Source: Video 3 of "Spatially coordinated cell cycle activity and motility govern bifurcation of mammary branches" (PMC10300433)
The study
The authors culture mouse embryonic mammary glands together with their surrounding mesenchyme, film them live, and ask what cell proliferation, cell movement and contractility each contribute to the growth and shaping of the epithelium.

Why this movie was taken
It is the vehicle control for a test of cell cycle inhibition with Mitomycin C. Mammary buds were dissected from E13.5 K14-Cre;R26R-mT/mG embryos and cultured for about 3 days before imaging. The epithelium expresses membrane GFP (mGFP, shown in gray); the mesenchyme is not shown. Single panel, 2D widefield epifluorescence, 10x air objective, one image every 3 h for 93 h. Between 45 and 47 h the medium contained only the vehicle (PBS); imaging then continued in normal medium. Elapsed hours are printed at lower right. Scale bar 100 µm. The file may repeat frames.

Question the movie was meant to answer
How do the shape and extent of the mammary epithelium change over time without the inhibitor, before and after the mock treatment, and where and when do any changes occur?

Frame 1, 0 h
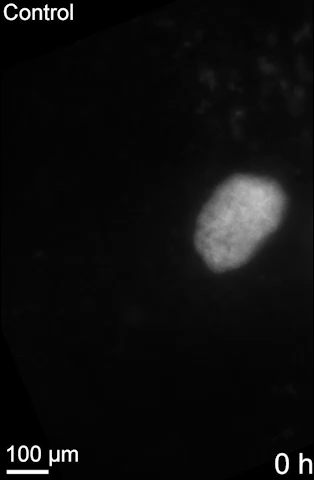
The mammary bud is a compact, solid ball of epithelium that has sunk from the embryonic skin into mesenchyme. Here it remains an unbranched rudiment: one smooth ovoid, roughly 250 by 170 µm, slightly narrower at one end, with no stalk, cleft or side bud. K14-Cre has recombined the reporter in its keratinocyte lineage, so membrane GFP outlines the epithelium. The surrounding mesenchyme is present but unseen; the faint scattered patches some distance away are probably recombined skin epithelial remnants or background.

In other work, the bud stays fairly quiescent until around E15–16, when it resumes proliferation, elongates into a sprout and begins to branch. Mesenchymal signals such as FGFs and neuregulin, together with the matrix, support that transition. Growth needs new cells, but cell movement and actomyosin contractility could also reshape the tissue, and the study aims to separate these contributions. This gland receives only PBS at 45–47 h, so it sets the normal course against which Mitomycin C is judged.

After about three days in culture, the bud is intact and evenly labelled, and it has not visibly begun to branch. The tapered end could become a sprouting tip, but one frame cannot show that. Widefield imaging blurs its depth, so the outline reports projected extent, not volume.

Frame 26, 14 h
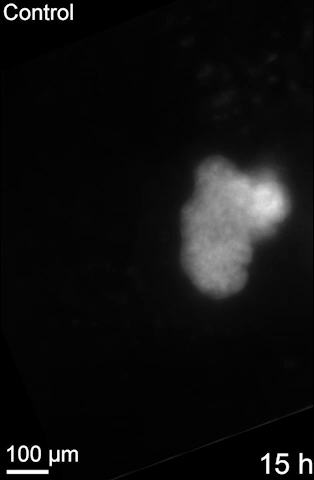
The bud has left its quiescent shape and begun to branch. By 3–6 h on the movie's clock, a shallow indentation bends one flank and a notch appears on the opposite side. Both deepen through 9–12 h, setting off a rounded lobe at the broad end. Beside it, a second blunt bud is distinct by 12 h and protrudes further by 15 h. The formerly tapered end advances about 60 µm but broadens rather than sharpening into a narrow sprout, and its flank on the lobe's side becomes finely scalloped.

Projected area rises by about two-thirds, so the epithelium is probably adding cells, though flattening could contribute. Because the fronts advance while the lobe at the broad end stays nearly in place, growth is uneven; cell movement and local contractility may help shape the clefts, but individual cells are not resolved. That lobe's brighter, blurred mGFP probably reflects tissue stacked in depth, perhaps the old neck region, rather than stronger expression. All this precedes the mock treatment.

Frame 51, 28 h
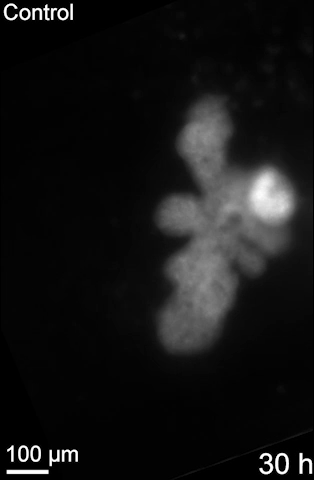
The gland has turned from a lobed bud into a small branching tree, through both elongation and lateral budding. By 18–21 h on the movie's clock, the second bud becomes a rounded tip on a neck, while a new bud emerges from the flank facing away from the bright lobe. The fine scallops on the other flank fade instead of each becoming a bud, so not every ripple in the outline commits to branching. Clefts isolate the new bud by 24–27 h, and smaller buds emerge opposite it. Both main tips advance about 130–140 µm over 15 h, the larger one fastest after 24 h.

Tips stay broad while the tissue behind them narrows into stalks. Even growth would not produce this; cells probably move toward tips or rearrange within stalks, perhaps with contractility deepening the clefts, while division supplies new cells. The dimmer core suggests the epithelium is thinning as it spreads. Its dark spot is probably a gap between branches: in other work, embryonic mammary rudiments branch as a solid mass without a lumen (PMC10959526).

The bright lobe stays put and sharpens into a compact, notched mass overlying dimmer buds. It is probably epithelium stacked along the viewing axis; whether that is an old neck or branches growing in depth cannot be told in this view.

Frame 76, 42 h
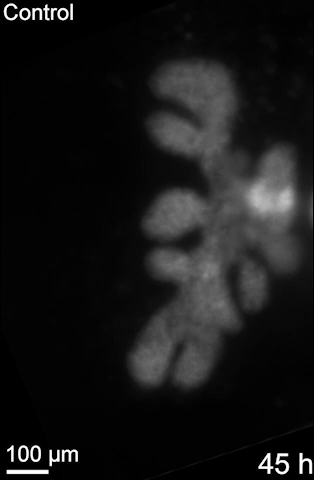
The gland now branches in two ways: one main tip splits in two, while side buds keep separating from the stalks. The tip farthest from the bright lobe flattens and notches at about 36 h on the movie's clock; by 42–45 h it is two parallel tips. Its cleft floor lies roughly 50 µm behind the initial notch, while the tips advance a similar distance, so tip growth alone probably does not explain the split. Cells may also leave or rearrange at the cleft, perhaps with local contractility, unless blur hid an earlier groove. In mammary organoids a tip likewise flattens before it clefts, and cells slow as they approach the cleft (PMC10112963).

On the other main branch, a side bulge is cleaved off from 36 h, and the leading tip curves toward that side. Flank buds also become discrete, so branching continues alongside expansion, which probably requires division.

The bright lobe takes part too: a dimmer outgrowth extends from or beneath it after 36 h. This is the baseline just before PBS.

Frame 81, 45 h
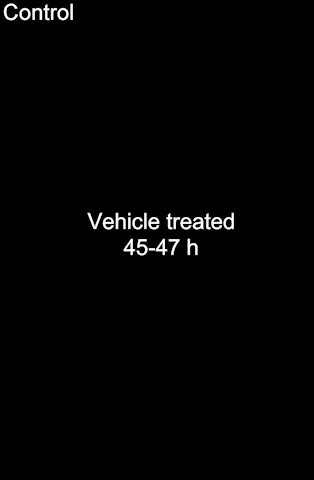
The gland is out of view here: a title card stands in for the 45–47 h vehicle step, so its loss from the picture is not loss of GFP or tissue, and nothing can be said about growth during the exposure. The last view, at 45 h on the movie's clock, shows an intact tree with a freshly split tip, a curved leading tip and several stalked side buds.

PBS should not disturb the epithelium, but medium changes and handling could. In the paired experiment, Mitomycin C crosslinks DNA and stops cells from cycling, while movement and contractility can, at least initially, continue. This gland keeps all three, so the next frames should show whether tips advance and clefts deepen at their earlier pace; a stall here would point to handling rather than blocked division.

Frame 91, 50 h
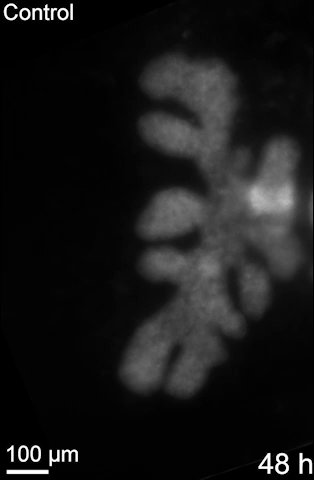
The gland has come through the PBS step intact and growing: at 48 h on the movie's clock, about an hour after vehicle removal, its tips are rounded, its clefts open and its mGFP retained, with no sign of collapse or regression. Since the last view at 45 h its projected area has risen by about 10% and the split tip has advanced about 20 µm, both similar to the preceding 3 h. Handling and vehicle therefore did not measurably slow it, although a brief pause followed by recovery could be missed.

The epithelium now spans about 830 µm, roughly three times the starting bud's length. The split tip remains two parallel branches separated by a cleft of about 120–130 µm, and small bulges on the outer flank may be the next side buds. The opposite leading tip hooks around its side branch, with mesenchyme presumably filling the space between them. Outgrowths extend to both sides of the bright lobe, so this region contains growing branches.

The trunk is dimmer than most tips, consistent with thinner ducts behind thicker, cell-rich ends. Division presumably still supplies cells while movement and contractility distribute them, but this frame cannot separate those contributions.

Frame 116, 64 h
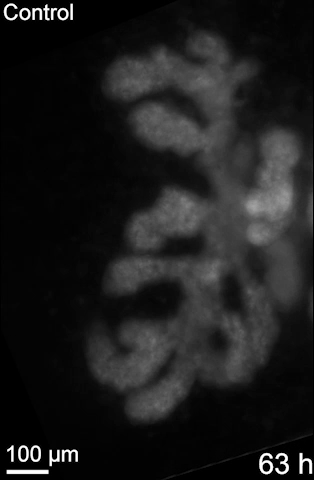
The mock-treated gland shows no lasting stall: it keeps making branches, and now its daughter branches divide too. On the movie's clock, the hooked tip notches by 51 h and is two tips by 54 h; a further small twig emerges from that region at 60–63 h. At the opposite end, the larger member of the earlier split pair broadens, then forks into two curling arms at 57–63 h, while its sister mainly elongates. The mid-trunk branch gains a waist that sets its tip apart.

Growth remains local: one flank branch lengthens by about 80 µm with little widening, whereas the side branch inside the hook barely advances. The outer-flank bulges become buds by 54 h, then meet or overlap in projection; widefield cannot tell fusion from crossing at different depths.

Leading tips at the two ends advance about 60–80 µm in 15 h, less than before, but an outer-flank bud gains about 120 µm, near the fastest earlier pace. The quickest growth has therefore moved from the main tips to a lateral branch. Division probably supplies cells, while movement and contractility could direct them into narrow stalks and forks. The trunk stays dimmer than most tips.

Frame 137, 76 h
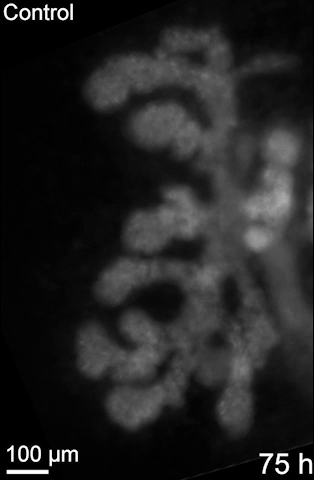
The gland keeps branching about 28 h after mock treatment, but growth is now very uneven among its tips. The fastest is a branch from the crowded outer flank, which pushes a bulge free by 66 h on the movie's clock and extends about 120 µm by 75 h. Because it slides past dimmer neighbouring tissue as a discrete branch, the contact seen there earlier was probably overlap in depth rather than fusion.

The thin twig at the opposite end lengthens by about 90 µm while staying narrow, and the bud beside it arches over the leading branch. By contrast, the side branch inside the hook hardly advances but cleaves off a small bud near its base, and the mid-trunk branch deepens its side cleft. The forked arms separate further, and their sister branch swells at the tip while its stalk narrows.

Clefting without tip advance suggests local cell rearrangement or contractility. In other work on these glands, blocking proliferation does not prevent branch points from forming, whereas cell motility is critical for them (PMC10959526). Division is therefore probably needed more for the long extensions than for the clefts. Local mesenchymal signals may set which tips run ahead.

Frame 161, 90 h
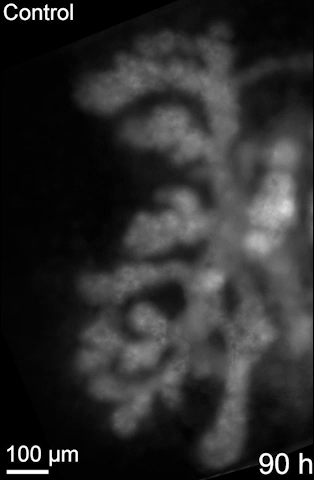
The gland is still branching more than 40 h after mock treatment, now mostly by subdividing existing tips rather than by every tip advancing. The swollen sister of the forked arms becomes angular by 81 h on the movie's clock, notches by 84 h and is two narrow tips by 87–90 h. One tip barely advances, and the cleft occupies space that epithelium filled at 75 h, so cells have probably left or rearranged there, perhaps with local contractility. The adjacent forked arm also becomes two-lobed.

Elsewhere, the outer-flank branch extends about 80 µm and loses its waist as its stalk lengthens, but it slows from about 20 µm to about 10 µm per 3 h. A neighbouring flank branch gains about 40 µm and narrows. The hooked branch advances little but grows scalloped, with small buds along its outer side. The thin twig's tip leaves the field by about 81 h.

Cell division probably sustains this continued expansion, with local rearrangement setting where tips divide. Increasing blur probably reflects greater thickness or focus drift, so fine lobes are uncertain.

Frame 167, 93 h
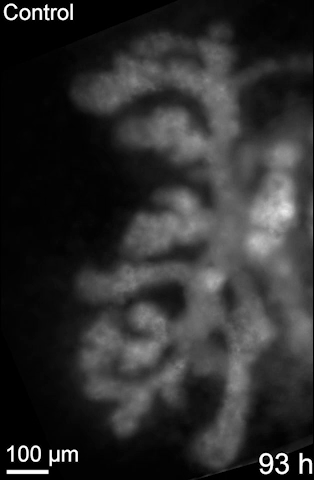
The gland is still extending slowly in the last 3 h, with no clear new split. The outer-flank branch advances about 10 µm, roughly half its pace at 75–81 h, as its tip bends and reaches the edge of the imaged area. The hooked branch and the side branch inside it shift by no more than the growing blur at their edges could explain. The forked arms hardly move. One arm keeps its two lobes, while its lower lobe now blends with the neighbouring branch into a nearly continuous rim; swelling, contact or lost focus could all do this.

Without inhibitor, the smooth 260 µm bud has become a tree more than 1 mm long with roughly nine times the projected area, though late blur inflates that figure. It was still branching well after the mock treatment. That expansion probably required division, while stalk narrowing and clefting with little tip advance point to cell rearrangement, perhaps with contractility. This control cannot rank these contributions; the Mitomycin C gland tests how much branching needs continued cell cycling.

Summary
A compact epithelial bud turned into a branched tree over 93 h on the movie's clock, keeping mGFP throughout. At 0 h it was a smooth ovoid about 260 µm long. Clefts appeared by 3–6 h, and by 30 h rounded tips sat on narrowing stalks with side buds along them. From 36 h a main tip split while side buds kept forming, so the gland uses both modes of branching. The tree spanned about 830 µm at 48 h, just after mock treatment. Daughter branches then divided again (51–63 h), some tips ran ahead of others (66–75 h), and a swollen tip narrowed and split (81–90 h). By 93 h the tree exceeded 1 mm.

In other work, the mesenchyme supports growth while the epithelium itself largely sets how branch points form (PMC10959526). Division probably supplied the cells, while movement, rearrangement and contractility probably shaped stalks and clefts. None of these was measured here.

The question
Without inhibitor, the epithelium expands and branches both before and after mock treatment, with no lasting stall: area rose by about 10% from 45 to 48 h, as in the 3 h before, and then nearly doubled by 93 h. The movie answers this clearly for projected shape and extent. The 0 and 30 h frames show the bud becoming a lobed tree, 48 h shows it intact after PBS, and 75 and 93 h show continued extension and subdivision. Change is concentrated at tips and flanks, while the trunk stays comparatively fixed. The trunk dims until about 60 h and then brightens along with the rest of the gland, so late brightness is not a guide to thickness.

In the paired Mitomycin C movie, one gland that had also expanded several-fold by 45 h gained only about 10% in area from 48 to 93 h, yet a few small side buds still separated at 48–63 h. This fits the published view that new cells are needed for ductal growth but that proliferation is not needed to make a branch point (PMC10959526).

The answer is partial for rates and mechanism: the exposure itself was not imaged, tissue leaves the field, and late blur hides small lobes and inflates area. One gland per condition cannot give effect sizes.

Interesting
1. Neighbouring tips grow unequally. From 48 to 75 h the hooked branch advances about 120 µm, but the side branch inside it only about 25 µm. Local inhibition, depleted growth factor or confining mesenchyme could explain this. The difference is clear, the cause a guess. Ablate the hooked tip or place an FGF bead beside the slow one.

2. Branches form lobes without advancing. The mid-trunk branch keeps nearly the same reach from 75 to 93 h yet stays deeply lobed, and an 81–90 h split leaves a cleft where epithelium had been. Cells may leave the cleft or be drawn in by contractility. Confidence is moderate, because depth is blurred. Test with confocal cell tracking and local myosin inhibition.

3. A twig about 40 µm wide extends beside much broader tips (60–75 h). It could be a tip with few cells, a different mesenchymal niche, or a branch seen edge-on. Confidence is low. Test with 3D imaging, EdU and stromal markers.

